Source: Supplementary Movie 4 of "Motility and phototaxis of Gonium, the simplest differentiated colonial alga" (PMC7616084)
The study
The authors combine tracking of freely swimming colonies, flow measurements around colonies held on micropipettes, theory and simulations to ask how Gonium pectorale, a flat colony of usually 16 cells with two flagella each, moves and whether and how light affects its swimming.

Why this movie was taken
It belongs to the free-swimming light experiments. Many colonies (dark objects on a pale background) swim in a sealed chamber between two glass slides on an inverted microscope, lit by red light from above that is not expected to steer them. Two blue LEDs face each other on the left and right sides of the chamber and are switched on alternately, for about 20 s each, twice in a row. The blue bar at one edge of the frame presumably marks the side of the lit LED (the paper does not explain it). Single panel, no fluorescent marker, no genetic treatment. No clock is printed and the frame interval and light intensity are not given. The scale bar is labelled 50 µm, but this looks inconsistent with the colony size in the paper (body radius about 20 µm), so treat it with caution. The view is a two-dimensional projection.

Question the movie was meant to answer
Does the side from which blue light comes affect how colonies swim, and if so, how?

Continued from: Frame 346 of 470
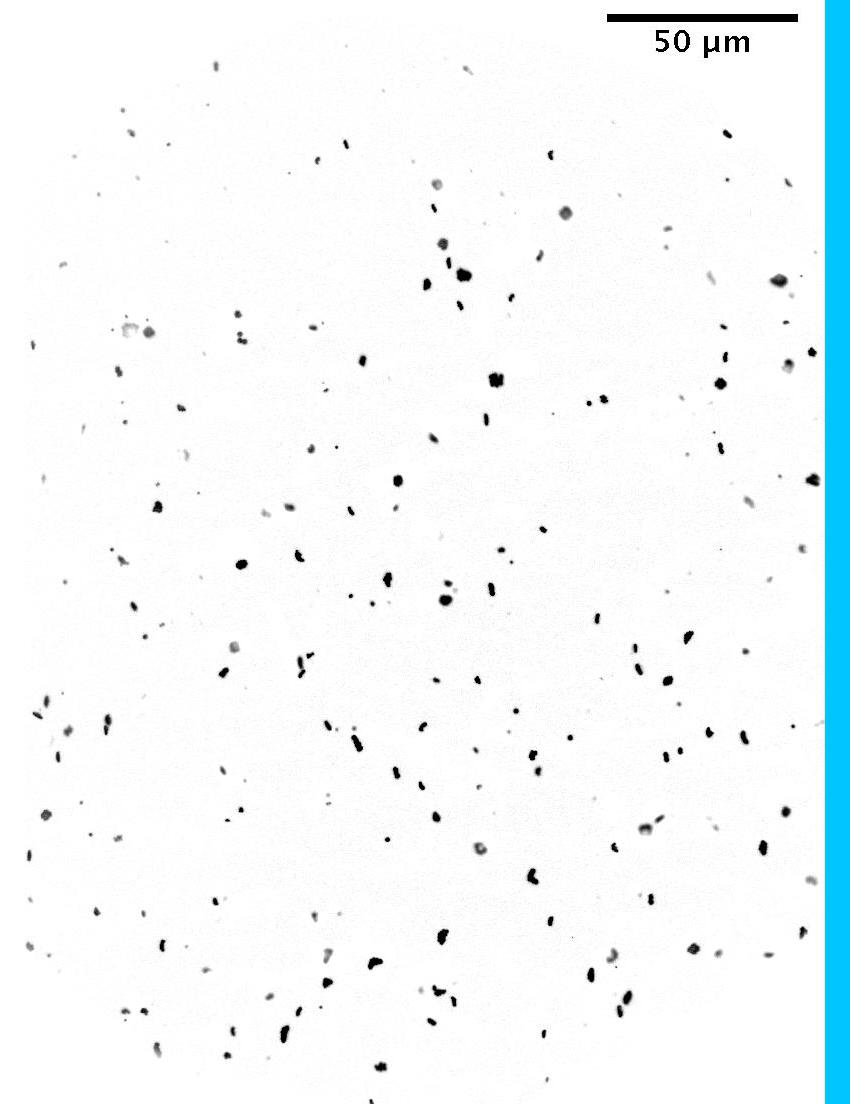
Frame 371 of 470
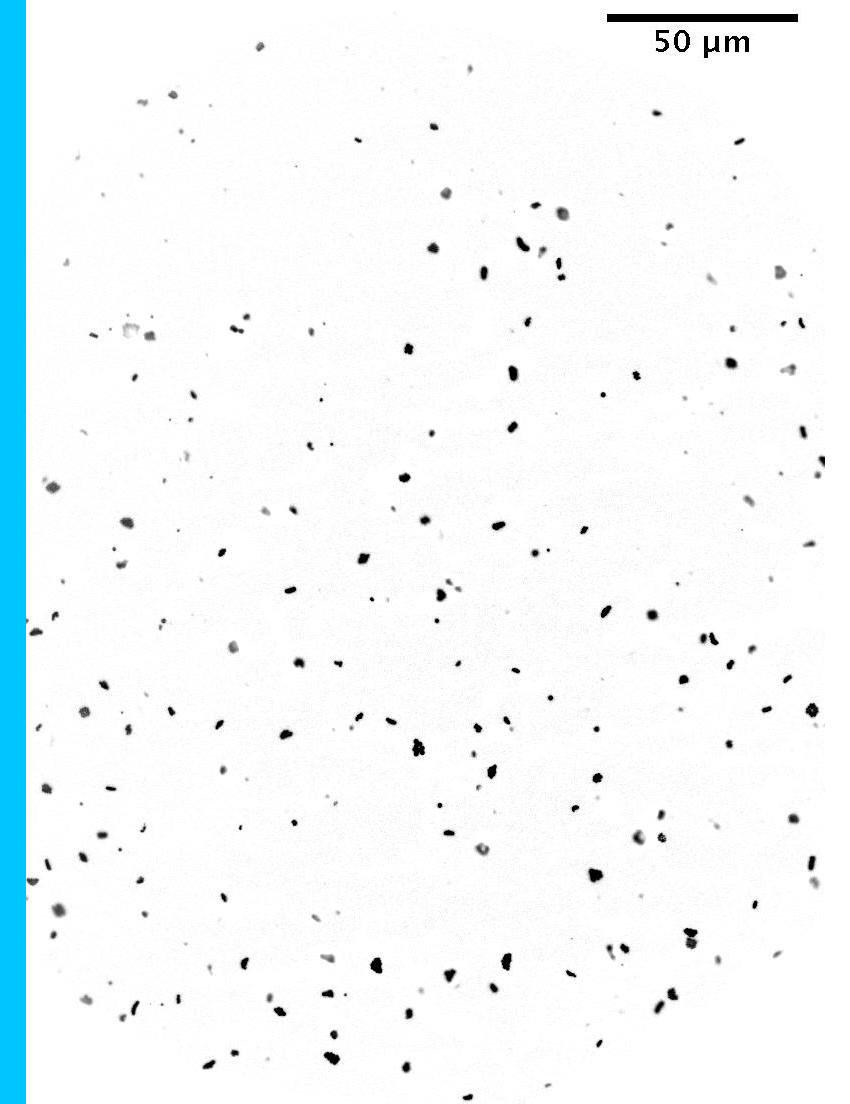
The colonies swim right for the first half of this interval, then begin their third turn toward the left. From about frame 361 runs bend to either side across the beam, and many plates seen as upright rods come to lie diagonal or edge-on along the beam, so their axes have swung off it, probably through unequal rim-cell beating. Few have reversed. The bar changes only in the last frame, about ten frames after the bending starts, so the bar probably trails the LED and the colonies' own paths mark the switch better.

A large plate near the centre shows the start of the turn. Just as the shared bending begins it opens from a rod into a face-on rosette and loses about half its speed, probably because its axis swings through depth. Of the two slow plates above it, the upper narrows edge-on and swims right about three or four body widths, so it was never stuck. The lower also turns edge-on but gains only about one; drag near the glass may still hold it back.

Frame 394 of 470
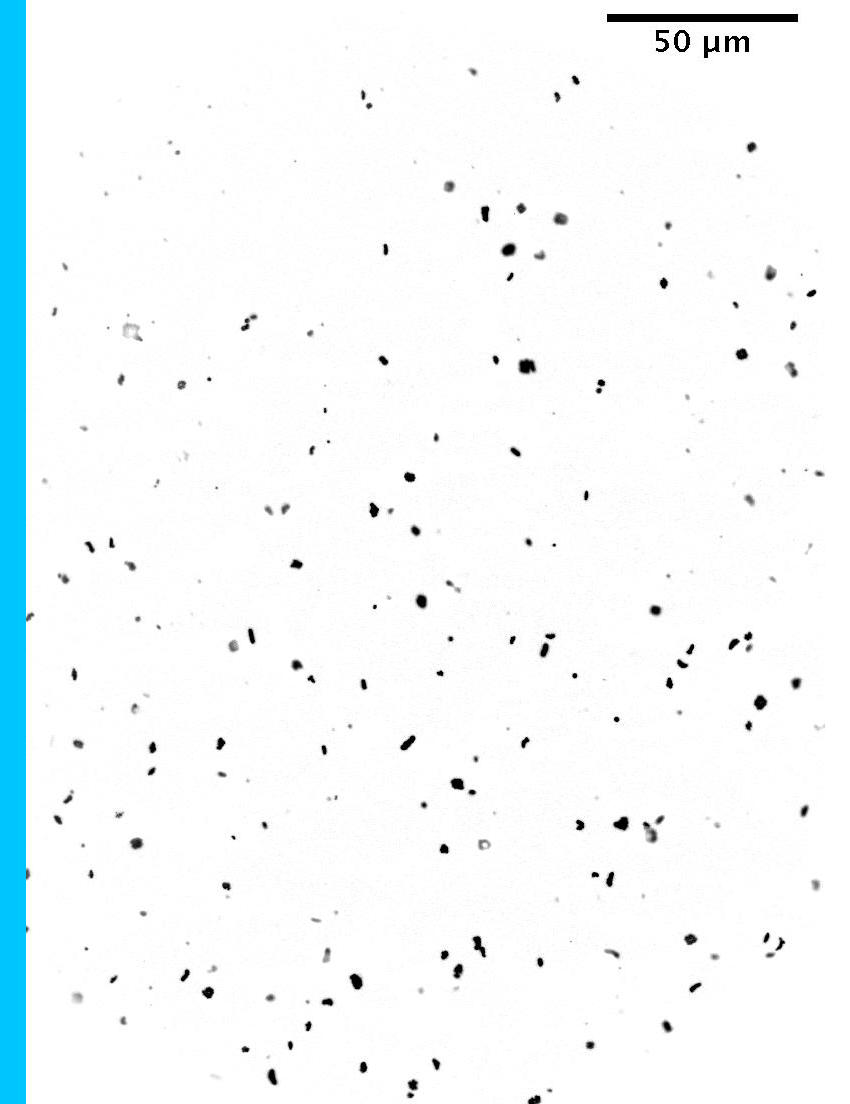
The colonies carry out their third turn, and many now swim back toward the lit left LED, so positive phototaxis repeats again. One near the lower right shows the whole sequence. It parts from a stationary pale plate while edge-on along the beam, swims across it, then swings to an upright rod and runs left, covering about five body lengths in all. Its path bends with its axis while it keeps moving, so the unequal rim-cell beating probably steers without stopping propulsion.

Other routes differ. Below the centre, a lobed face-on plate slows, stalls, then backtracks left and narrows to a rod, probably having turned through depth. A larger plate to its lower right is still swimming up across the beam, its turn unfinished.

The population stops gaining ground to the right about five frames after the bar changes, but about 15 frames after its paths began to bend. The two earlier turns took the same 15 frames from first deflection to balance, roughly two and a half seconds if the 20 s periods hold. That constancy suggests a turning time set by the colonies, while the bar marks each switch less exactly.

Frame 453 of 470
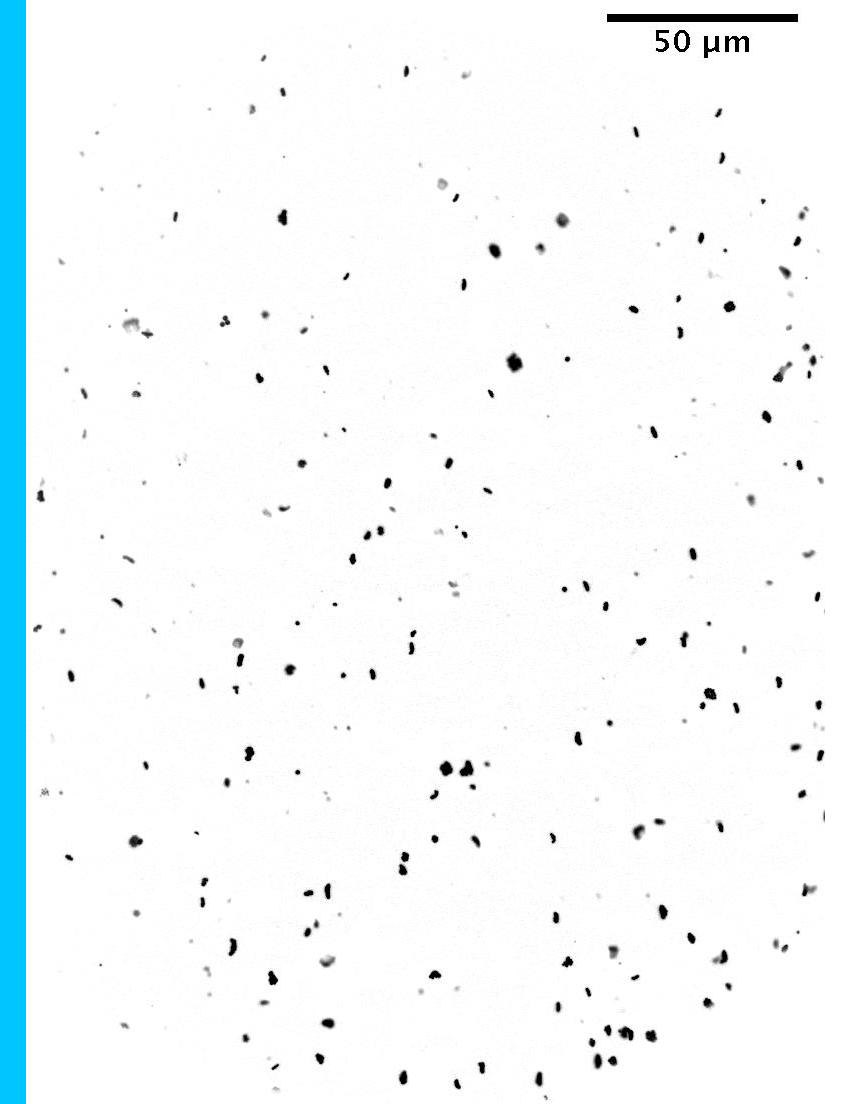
The colonies complete their third turn and stream left toward the lit LED, so the fourth lighting period repeats the second: positive phototaxis again settles into steady steering. Colonies that overshot during the last rightward phase are probably the ones now filling the right and lower right margins.

One rod below the centre shows how a heading can survive wobble. It runs left at a nearly constant pace while its profile leans first one way, then the other, about upright. Its axis therefore probably precesses around the light direction, so sideways thrust averages out, whereas large tilts earlier stalled other plates.

Another colony in the lower right covers about ten body widths left and comes alongside a large face-on plate. That plate barely moves, then edges upward and slightly left before they touch, perhaps from its own tilt or the swimmer's flow.

Above the centre, colonies exchange roles. The upper slow plate of the previous rightward phase is now an edge-on rod that runs about twelve body lengths left. A colony that had swum steadily beside it now gains only about a body width, alongside the lower plate, which remains slow. Poor headway is thus a passing state in at least some colonies, perhaps set by depth, tilt or contact with the glass.

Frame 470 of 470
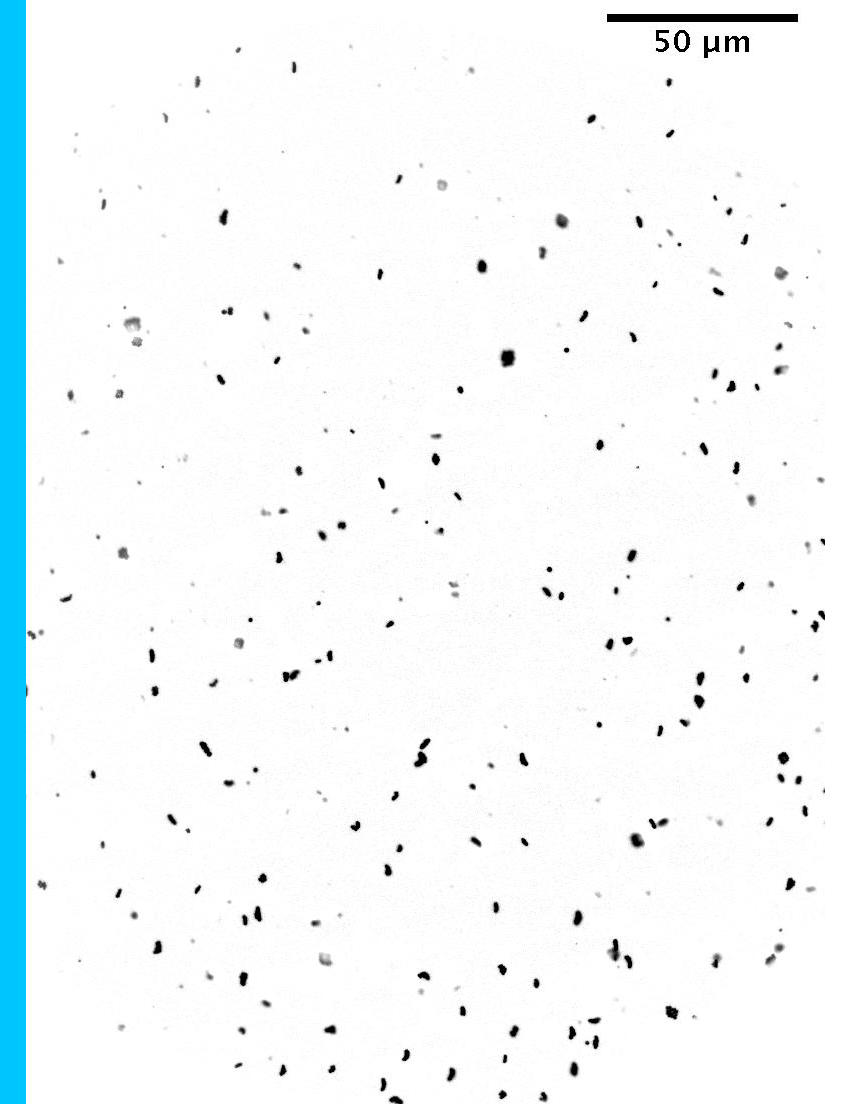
The colonies keep steering toward the lit left LED until the movie ends, so the side of the blue light has set the main swimming direction through all four periods and three reversals. The repetition makes drift or chance an unlikely explanation. Rim cells reading the light as the colony spins remain the probable mechanism, but eyespots and flagella are not visible here.

Steady alignment still pays. A lower-right rod runs about six body lengths left at an almost constant pace. Another catches a large plate that gains only about one body width, even though that plate narrows edge-on, so tilting alone does not guarantee headway.

Right of centre, a fast colony apparently overtakes a slow one: they merge into one lobed outline, then part. Below the centre, two large face-on plates tip edge-on and creep left while overlapping, perhaps hindering each other. The two dark plates above the centre still barely advance, so a minority stays poorly steered.

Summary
*Gonium* colonies swim by flagellar thrust roughly perpendicular to their plate. They steer without a nervous system, probably because rim cells change their beat as spinning carries their eyespots through light and shade; other work on *Gonium* reports that light-facing rim cells push less for a while, so the colony turns toward the light (PMC7616094). This movie resolves neither eyespots nor flagella. Colonies began with mixed headings (frames 1–7), turned toward the lit right side by frame 23, and swam that way to about frame 124. They then reversed three times: paths began to bend at about frames 124, 247 and 361, net motion passed through zero at frames 139, 262 and 376, and most colonies then swam toward the new side. The bar changed at frames 126, 254 and 371, so it probably trails the LED, by up to about ten frames. If each period lasted 20 s, the movie spans about 77 s and the population took about two and a half seconds from first deflection to balance in every turn; stragglers took several times longer. Among larger colonies, plates seen edge-on and facing the LED approached it three to six times faster than plates seen face-on. Tilt, not size, was the better guide to headway.

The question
Yes: the lit side sets the main swimming direction, and most colonies swim toward it, which is positive phototaxis. In each steady period about three quarters to four fifths of the objects followed advanced toward the light, about a fifth hardly moved (some perhaps debris or stuck), and only one to four in a hundred went the other way. The movie answers "whether" clearly, provided the bar marks the lit LED. The best evidence is the initial alignment and three reversals in the same chamber, each followed by sustained swimming toward the new side. Neighbours turning to either side and moving in opposite directions argue against a bulk current. It answers "how" only partly: plates reorient and then advance along their new axis, but the flagellar response is invisible. There is no blue-off period or intensity series, and the view loses and regains colonies at its margins.

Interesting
1. Colonies turn by different routes: some curve across the beam to either side while still swimming, others stall face-on (frames 247–292, 361–394). Wobble phase at the switch may choose the route. I am confident of the difference, less of the cause. Three-dimensional tracking with switches timed to wobble phase would test it.

2. Slow colonies are not a fixed class. A large plate near the centre made little headway through much of the second rightward period (frames 263–346), then ran steadily left (frames 394–470), while a former steady swimmer beside it stalled. Another large plate stayed slow throughout. Depth, contact with the glass or tilt may switch a colony between states. I am confident of the change, unsure why. Deeper chambers, depth tracking and flagellar imaging of the same colonies would help.

3. The straight runs weave from side to side about every 16 frames, close to the 15 frames a turn takes to reach balance. If the weave follows the colony's spin, an early turn needs only a spin or two. I am moderately sure of the timing and less sure of the link; recording spin and turning together in single colonies would test it.

